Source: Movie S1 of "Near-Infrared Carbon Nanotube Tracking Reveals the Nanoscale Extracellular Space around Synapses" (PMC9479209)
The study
The authors put near-infrared luminescent single-wall carbon nanotubes into living cultured rat hippocampal slices and follow individual nanotubes to probe the size and diffusion properties of the brain extracellular space near and away from excitatory synapses, which are labelled separately with GFP-PSD95.

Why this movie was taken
It shows the raw nanotube recordings on which the tracking is based. Slices were incubated for 2 h with (6,5) nanotubes coated with phospholipid-polyethylene glycol, then imaged in the CA1 region on a wide-field single-molecule microscope (60x objective, EM-CCD camera). Single greyscale panel: excitation at 845 nm, nanotube emission at 985 nm; brighter means more near-infrared signal. Background may include tissue autofluorescence and out-of-focus nanotubes. The GFP synapse channel is not shown. 33 frames per second (about 30 ms per frame), printed clock 0.00 to 14.97 s. A scale bar is drawn but its length is not given in the available text; nor is the exact slice, depth or whether it was drug-treated.

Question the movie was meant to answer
Can individual nanotubes be detected in living brain tissue, and how do their position and brightness behave over time?

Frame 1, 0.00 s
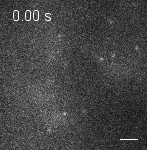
Living CA1 tissue is a tight packing of neuronal and glial processes, separated by the extracellular space: a continuous, fluid-filled network of clefts and small pockets, lined by membranes and partly filled with hyaluronan-based matrix. Transmitters, ions and nutrients diffuse through it, so its local width and viscosity help set how far signals spread around synapses. In other work its widths range from tens to hundreds of nanometres, below what this microscope resolves. The nanotubes therefore serve as probes: each is about a nanometre thick but probably hundreds of nanometres long, with a phospholipid-PEG coat that limits sticking, so its wandering should report the walls and drag around it.

After the 2 h incubation, nanotubes have entered the slice at low density. About half a dozen separate spots of nanotube emission stand above the noise, far enough apart to follow singly; two or three are crisp, while others are faint or spread, probably lying above or below the focal plane. The close-up holds only one or two candidates barely above noise. The uneven haze is probably autofluorescence plus out-of-focus nanotubes, so it does not map cells. One 30 ms exposure cannot tell diffusing nanotubes from trapped, membrane-bound or internalised ones.

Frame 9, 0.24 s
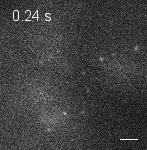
Over this quarter-second the nanotubes hold their ground in the tissue while their emission fluctuates. The two steadiest, and the close neighbour of one of them, shift by less than about a spot width, so they are either locally confined between membranes and matrix or attached to them. Slow drag-limited wandering below this resolution is also possible, and so short an interval cannot separate these.

Others flicker strongly: the lowest nanotube flares by 0.03–0.09 s, fades, then returns weakly at 0.24 s, while the candidate in the close-up disappears and reappears at almost the same place, peaking again at 0.21 s. That return makes it a likely nanotube rather than noise, and argues against sideways escape. Its dark gaps could come from brief quenching, rotation or small excursions in depth. Two faint spots in the darker central tissue recur at 0.15 and 0.24 s, so the initial count probably missed dim nanotubes.

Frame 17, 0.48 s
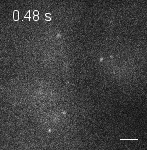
The nanotubes now behave differently from one another, as expected if each meets its own local walls and drag. The close neighbour of the steadiest nanotube goes dark near 0.33 s, then reappears by 0.36 s about a spot width closer to that nanotube, which barely moves. Because one shifts while the other stays, drift of the whole slice cannot explain the step. The neighbour is therefore probably mobile within the extracellular space, which weakens firm attachment for it, though one small step cannot show free diffusion.

The rightmost nanotube fades after 0.24 s but still shows weakly at 0.30 and 0.42 s, by then about half a spot width or more farther from the steadiest nanotube, so it too is probably on the move while dim.

Blinking remains independent. The lowest nanotube is nearly lost at 0.36–0.39 s and peaks at 0.45 s in its old place. A focus change alone would not easily produce such unsynchronised changes; local excursions in depth, rotation or transient quenching remain possible. The close-up nanotube flares at 0.45 s, then looks dimmer and broader at 0.48 s. A faint spot in the upper darker tissue recurs from 0.33 s, probably another dim nanotube.

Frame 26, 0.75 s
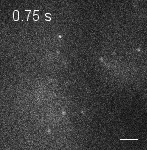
Two nanotubes now travel while the slice itself stays still. The close neighbour of the steadiest nanotube drifts away from it from about 0.60 to 0.75 s, by roughly a spot width, undoing its earlier approach while its partner holds position. The rightmost nanotube, when it flares again at 0.63 s, lies about a spot width farther out than at 0.24 s, in the direction it was already heading while dim. Such motion fits nanotubes wandering along confined stretches of extracellular space; for the neighbour a loose tether at one end is still possible.

The close-up nanotube and the lowest one both fade close to background at 0.60–0.66 s, then return by 0.72 s close to where they vanished. A shared focus shift is unlikely, because the lower steady nanotube remains visible and the rightmost one flares during that gap. In similar slice work the excitation was circularly polarised (PMC7093457); if so here, turning within the focal plane would not darken a nanotube, though tilting out of it could, alongside depth excursions or quenching. A faint spot beside the lower steady nanotube recurs, probably another dim one.

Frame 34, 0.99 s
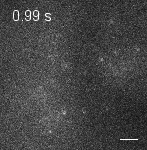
The nanotubes keep their separate habits, and their dark intervals look like properties of individual probes rather than of the whole slice. The close-up nanotube vanishes at 0.78 s, shines again at 0.84–0.87 s, dims at 0.90 s and is lost by 0.96 s, while the lowest one does nearly the reverse, brightening at 0.78 and 0.90–0.93 s. The two steadiest remain visible throughout. Disappearance therefore does not mean escape, although the close-up nanotube could have left focus or turned dark this time.

Both flickering nanotubes shift by only about a fifth to a third of a spot width. This fits short excursions between membranes and matrix, but is close to the localisation error of dim spots.

The steadiest nanotube's neighbour, after a dim moment at 0.84 s, has gone about another half spot width farther away, while its partner stays fixed. It is still exploring, not held.

The faint upper spot in darker tissue brightens at 0.87 s in place, strengthening its case as a nanotube. A diffuse spot recurring in the close-up is probably another, out of focus.

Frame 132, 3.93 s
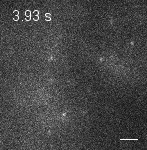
The rightmost nanotube now gives a clear case of transport through the extracellular space. It first edges outward to about 1.2 s, then from about 1.9 to 2.5 s it travels roughly three spot widths towards the steadiest nanotube, visible at successive points along the way, and from there wanders more slowly at the inner end to 3.93 s. It moves along a narrow line with little sideways spread, as expected if membranes or matrix leave it one slender corridor; sliding along a process or fibre would look similar. The spot brightens during the crossing, so it may also be coming into better focus.

The steadiest nanotube's neighbour also makes a return trip: between about 1.9 and 2.3 s it comes back by about one and a half spot widths, then jitters near its partner. The steadiest nanotube itself does not move, so slice drift explains neither journey. The lower steady nanotube settles about half a spot width away, near 1.0–1.2 s.

In the close-up, a nanotube flares at 3.69 s while a separate diffuse spot persists deeper in that area and sharpens by 3.93 s, so these are probably two nanotubes.

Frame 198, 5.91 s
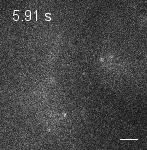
The mobile nanotubes keep pacing within their own stretches, and these stretches are unequal. The steadiest nanotube does not measurably move, so the slice is not drifting. The lower steady one wanders by up to about half a spot width, so it is not rigidly fixed. Against that reference, the rightmost nanotube retreats outward by about a spot width between 3.93 and 4.4 s, lingers there to 5.3 s, and moves inward again by 5.85–5.91 s, always on the same narrow line. It is still bright at 5.70–5.73 s and then dims. Firm attachment is therefore unlikely; it fits wandering in a slender corridor.

The steadiest nanotube's neighbour fades and returns while moving to and fro over about two-thirds of a spot width, so bounded wandering or a loose tether both remain possible.

The upper close-up nanotube flares at 5.28 s, nearly vanishes, and returns by 5.55–5.67 s within about half a spot width, so it is retained through the dark gap, whether by depth, tilt or quenching. Just below that area a blurred spot has been lit steadily since about 3.9 s, and another appeared near 4.2 s. These are probably nanotubes that entered the focal depth or recovered from quenching.

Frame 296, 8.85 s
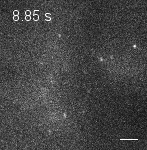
The rightmost nanotube can be followed almost without a break and still paces one narrow line. It wanders outward and inward by about a spot width between 5.91 and 7.8 s, dims at 8.0–8.16 s, flares at 8.25 s, and from 8.2 to 8.7 s moves away from the steadiest nanotube by nearly one and a half spot widths, then edges slightly back by 8.85 s. The steadiest nanotube holds its position, so slice drift cannot explain this. Because its dark gaps last only about a tenth of a second and it returns close to where it faded, it is very probably one nanotube throughout. Depth, tilt or quenching could each set its brightness.

The steadiest nanotube's neighbour makes a brief outing near 8.25–8.45 s, about a spot width away and back, so its stretch of space extends beyond where it usually sits.

The upper close-up nanotube and the lowest one still blink out of step near their old sites, so both are retained locally, by narrow walls, matrix or a tether. The diffuse spot in the close-up that had been present from the start fades out between about 6.5 and 7.2 s, so that nanotube probably left the focal depth or was quenched.

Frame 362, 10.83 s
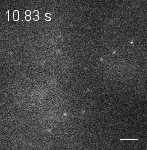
The extracellular space gives two nanotubes room for excursions larger than a spot width, and both follow ground they have covered before. The steadiest nanotube's neighbour leaves at 9.0 s and by about 9.4 s lies roughly one and a half spot widths away, passing through intermediate positions, then stays there to 10.83 s while its partner does not move. It occupied this same outer site around 1 s and 1.5–1.8 s. A repeated route with a bend in it argues for a connected cleft with two stretches, though a long tether is not excluded.

The rightmost nanotube goes outward a little farther to about 9.1 s, then returns inward by almost two spot widths by 9.8 s and stays near there, still edging inward by 10.83 s as its brightness swings. It is mobile but kept to its line, probably by narrow walls or matrix.

The upper close-up nanotube is close to background at 9.96–10.08 s, flares at 10.20 s, peaks at 10.59–10.71 s and fades again, always near its old site. The lowest one is dim at 10.59–10.62 s, just as this one shines, so a shared focus change remains unlikely.

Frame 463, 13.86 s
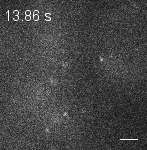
Both mobile nanotubes now make the reverse journeys, so the routes are open both ways. The steadiest nanotube's neighbour returns between about 11.0 and 11.3 s by roughly one and a half spot widths, through the same bend, and then jitters close to its fixed partner. This supports reversible travel within connected extracellular space, although a long tether remains possible.

The rightmost nanotube travels outward from about 12.0 to 12.6 s by nearly three spot widths, visible along the way, retracing the line of its first crossing. Afterwards it mostly lies slightly to one side of its earlier outer track, with an excursion of about a spot width near 13.7 s, as if in a side pocket or a wider part of the space.

The lowest nanotube, local until now, shifts by just over a spot width at about 12.5–12.65 s and then stays at the new site; its old site empties at the same moment, so it probably slipped into a neighbouring pocket. The lower steady nanotube makes a half-spot excursion at 11.5–11.9 s and returns.

The upper close-up nanotube shines at 13.3–13.7 s on its old site and is lost by 13.86 s, while the lowest one flares at 13.11 s, again out of step.

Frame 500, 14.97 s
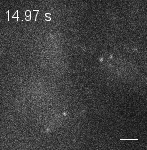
In the last second the nanotubes stay within the stretches of space they have already used, so the larger journeys seen earlier have not become free passage through the tissue. The steadiest nanotube does not measurably move, while its neighbour, jittering both ways, draws nearer by almost a spot width in all between 14.04 and 14.7 s and stays close at 14.97 s. This relative motion rules out simple slice drift and fits bounded wandering, with a long tether still possible.

The rightmost nanotube holds within about half a spot from 14.04 to 14.40 s, shines at 14.67–14.73 s, slips outward by nearly a spot width near 14.85 s and is back by 14.97 s. It is mobile, not adsorbed. The lowest nanotube flares at 14.04 s and from about 14.75 s steps sideways, back towards its earlier site, before dimming, so its two sites are probably connected.

The upper close-up nanotube flares at 14.22 and 14.52 s, vanishes for a frame or two, and returns at 14.61 s at much the same place, fading by the end; even the lower steady one dims at 14.22 s without moving.

Individual nanotubes are thus detectable in living tissue, but brightness alone cannot report their mobility.

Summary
Brain extracellular space is a connected network of narrow clefts between cell processes, and its walls and matrix limit how far a particle can wander. Over 15 s, phospholipid-PEG-coated nanotubes in CA1 showed a wide range of mobility. The steadiest nanotube stayed within about a twentieth of a spot width, close to the measuring error, so it was trapped or attached and the slice did not drift. The lower steady nanotube was not fixed: it wandered within about one spot width. The steadiest nanotube's neighbour shuttled between two stretches of space, moving in at 1.9–2.3 s, out at 9.0–9.4 s and in again at 11.0–11.3 s, about one and a half spot widths each time. The rightmost nanotube moved most. It crossed about three spot widths inward at 1.9–2.5 s, paced there for nine seconds, and crossed back at 12.0–12.6 s, always close to one narrow line. The lowest nanotube hopped to an adjacent site at about 12.5 s. The upper close-up nanotube kept its place. Both of these flickered in gaps of no more than about 0.15 s.

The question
Yes for detection. Several spots stand well above tissue background throughout and show no progressive dimming, so individual nanotubes are very probably detectable, although the movie cannot prove that each spot is one tube. For position, the nanotubes range from fixed (the steadiest) through locally wandering (lower steady, upper close-up) to travelling along defined routes (the neighbour and the rightmost nanotube), and the main tracks are nearly continuous. For brightness, fluctuations are fast and uncorrelated between nanotubes, so they belong to each probe. They are not a measure of mobility, though the rightmost nanotube is dimmest at its outer end and brightest in mid-route, as if its path tilts through the focal plane. Absolute diffusion rates and extracellular widths are not established, because the scale is not given. Nor is any link to synapses, which are not displayed.

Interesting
First, the rightmost nanotube retraces one slightly curved line about four spot widths long, with a sideways spread of under a tenth of a spot width before 12.5 s. Its steps show no lasting direction apart from the two crossings, so thermal wandering along a slender corridor is more likely than flow or directed transport. I am fairly confident of the confinement, less so of its cause: a cleft between membranes or sliding along a fibre would look alike. Two dim nanotubes in the darker tissue also slide along short lines. Super-resolution shadow imaging of the extracellular space around such a track would separate these.

Second, the neighbour's route has a bend, with a short stretch beside its partner and another leading away, used repeatedly in both directions. This suggests two connected clefts meeting at an angle, with moderate confidence. Hyaluronidase would ask whether matrix helps to hold it: in cultured hippocampal slices that enzyme roughly tripled the area explored by quantum dots (PMC10242443).

Third, the nanotubes blink independently while keeping their sites, so a shared focus change is not the main cause. Excitation in similar slice work was circularly polarised (PMC7093457); if so here, turning in the focal plane would not matter, leaving tilt, depth or quenching. Three-dimensional tracking would test depth, and nanotubes fixed in gel would show intrinsic blinking.

